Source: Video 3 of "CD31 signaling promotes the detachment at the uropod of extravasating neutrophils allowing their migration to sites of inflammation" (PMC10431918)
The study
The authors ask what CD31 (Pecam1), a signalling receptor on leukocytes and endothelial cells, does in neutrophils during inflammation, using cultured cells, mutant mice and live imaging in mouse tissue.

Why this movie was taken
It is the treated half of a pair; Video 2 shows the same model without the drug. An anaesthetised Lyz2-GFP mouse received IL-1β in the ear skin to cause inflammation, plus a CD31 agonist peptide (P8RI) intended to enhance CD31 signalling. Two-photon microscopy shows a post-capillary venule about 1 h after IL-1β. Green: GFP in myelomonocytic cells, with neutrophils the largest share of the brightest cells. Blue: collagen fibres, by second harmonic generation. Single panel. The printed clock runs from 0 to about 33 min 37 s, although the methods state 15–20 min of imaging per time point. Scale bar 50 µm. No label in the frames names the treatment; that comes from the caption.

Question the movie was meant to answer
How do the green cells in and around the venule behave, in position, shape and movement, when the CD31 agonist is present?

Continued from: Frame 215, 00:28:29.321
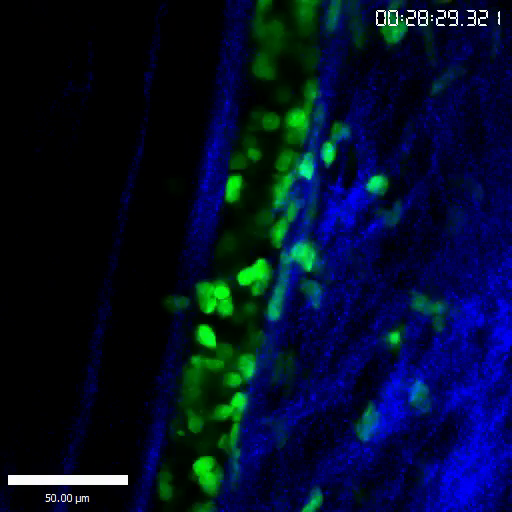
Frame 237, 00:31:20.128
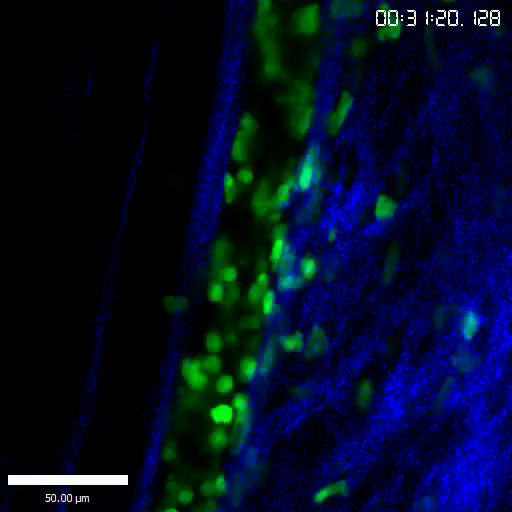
A leukocyte now leaves the lower venule wall, the clearest exit so far. The long wall spindle gives way to two slender cells in line; the lower end broadens on the collagen border, then between about 30:12 and 30:46 a body pushes outward, ending separated from the wall some 8 µm out. A spindle stays behind, so these are probably two cells, the outer one leaving the perivascular sheath. Endothelial crossing itself was not seen.

At the older site, the strand between wedge and spindle breaks within 34 s, confirming two cells there. The spindle later broadens toward the wedge, which barely advances.

A dim cell outside travels about 20 µm along the vessel in 103 s (12 µm/min), stretching, then contracts and stops. A deeper cell moves 10 µm the same way. The small dermal spot spreads again into a body about 15 µm long within about 68 s, then fades, so it was a cell that had rounded; sinking out of focus and a general dimming of the view could explain the fading. The rounded upper-bend body elongates but holds its place, so it stays attached. Luminal cells clump and loosen again.

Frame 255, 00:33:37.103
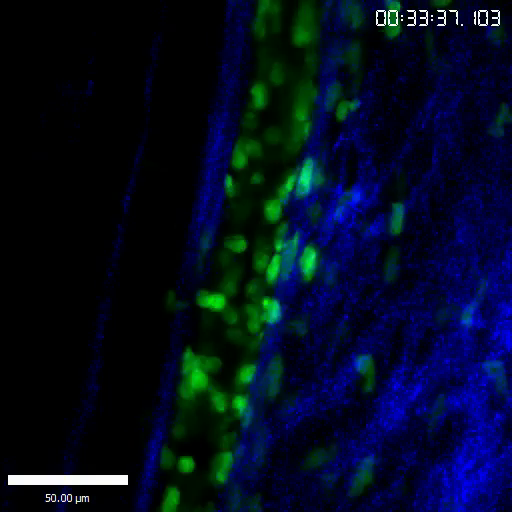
The leukocyte I called the clearest exit probably turned back to the venule. Its body first trails an extension to the wall, and by 68 s it appears to lie against the wall beside another spindle, about 11 µm away if matched correctly. If so, leaving the wall is reversible. Loss of focus is the main alternative, since GFP has faded since about 27 min while the collagen signal fell too, which bleaching of GFP alone cannot explain.

At the older site, the outer wedge draws up a curved rear within 68 s and becomes an oval cell parallel to the vessel. This is probably actomyosin contraction, but without net outward progress. A long-held wall cell below broadens over the collagen border in the last 34 s, a late crossing candidate with no exit seen.

Deeper, one cell moves roughly 13 µm outward, while another extends a long, thin process. The upper-bend body stays attached, and the small round cell on the lower wall has apparently held its site for about 28 min, so arrest is very stable there. The mid-lumen empties and refills, but its overall dimming cannot be read as loss of cells. The movie ends with adhesion, luminal turnover and dermal motility all still present under the agonist; whether it changes their rates needs quantification against untreated venules.

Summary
IL-1β-inflamed venules recruit leukocytes in steps: capture, integrin-mediated arrest, crawling, crossing, then migration through collagen. At 00:00 bright GFP cells, probably mostly neutrophils, already packed this venule, while scattered, mostly dimmer cells lay in the dermis. Luminal cells turned over throughout. Wall cells held, reshaped or crept: some stayed only minutes, but one small round cell on the lower wall apparently kept its site from about 05:41 to the end, about 28 min.

From about 02:16, cells outside crawled along the vessel, and from 07:24 many steered into the dermis, often at about 10–13 µm/min. A brief file of cells (14:14) stalled by 15:57, then repolarised by 17:05. Stretch-and-contract migration was clearest at 23:56, in mixed directions. Several cells looked like they were crossing (21:05, 25:38, 31:20), but I never followed one from lumen to dermis; one outward-moving cell probably returned to the wall by 33:37. GFP-positive area outside the vessel roughly doubled by 08:33 (about 660 to 1250 µm²; about 10 to 20 cells), then stayed near that level to about 26 min. After about 27 min the whole view dimmed. Collagen signal, which GFP bleaching cannot affect, ended near half its starting level, so a thinner-looking lumen at the end is not evidence that cells left it.

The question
Partly answered. With the agonist present, cells stay numerous on the luminal side and combine round, mobile shapes with elongated, wall-held ones (00:00, 05:41, 15:57). Outside, they form spindles, wedges and rods, crawl along the vessel, pause, reverse and move deeper (07:24–14:14, 23:56). Dermal occupancy rose mainly in the first 8–14 min, so adhesion and motility clearly coexist, and continued emigration is likely. Complete transmigration is not shown: the endothelium is unlabelled, depth overlap is possible, and 34 s intervals lose fast cells.

In untreated Video 2 (one venule, 16.5 min), fewer cells fill the lumen, many are stretched along one wall, and one cell outside stays joined to the vessel by a thin strand for about 8 min while its body swings. I saw no such long-lived tether here. Easier rear detachment with the agonist would fit, but one venule each, with different cell loads, cannot show whether the drug increases, slows or redirects any step.

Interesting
1. Crossing candidates recur within about 6 µm of one wall site just below the bend (05:41, 15:57, 33:37). The 15:57 candidate then apparently crept some 19 µm along the wall by 23:56, so a crawling cell outside the endothelium is also possible. In mouse cremaster muscle, perivascular mast cells create such exit hotspots (PMC9672103). Confidence is moderate for recurrence, low for crossing. Test: label junctions, pericytes and mast cells, then map exits in 3D.

2. GFP cells accumulate almost entirely on one side; beyond the opposite collagen border lies a nearly empty dark band. That band may be an unlabelled structure, such as a paired vessel, blocking entry, or chemoattractant may be one-sided. Yet GFP bodies flash at one spot on that border (05:08, 08:33, 12:32), and a cell stays there from 19:57 to the end. The asymmetry is clear in this view, its cause unknown. Test: dextran and vessel labelling, with full z-stacks.

3. Cells outside often travel along the venule, and one probably returned to its wall (33:37). The perivascular sheath may be a decision zone where CD31 or chemokine signals set commitment. Elsewhere, wild-type neutrophils stay attached to their exit site for about 12 min, and failed rear release leaves long tails (PMC13694715), so detachment is worth measuring. Confidence is moderate for travel along the wall, low for return. Test: photoconvert perivascular cells, track them faster in 3D and time rear release, with control peptide and CD31-deficient neutrophils.

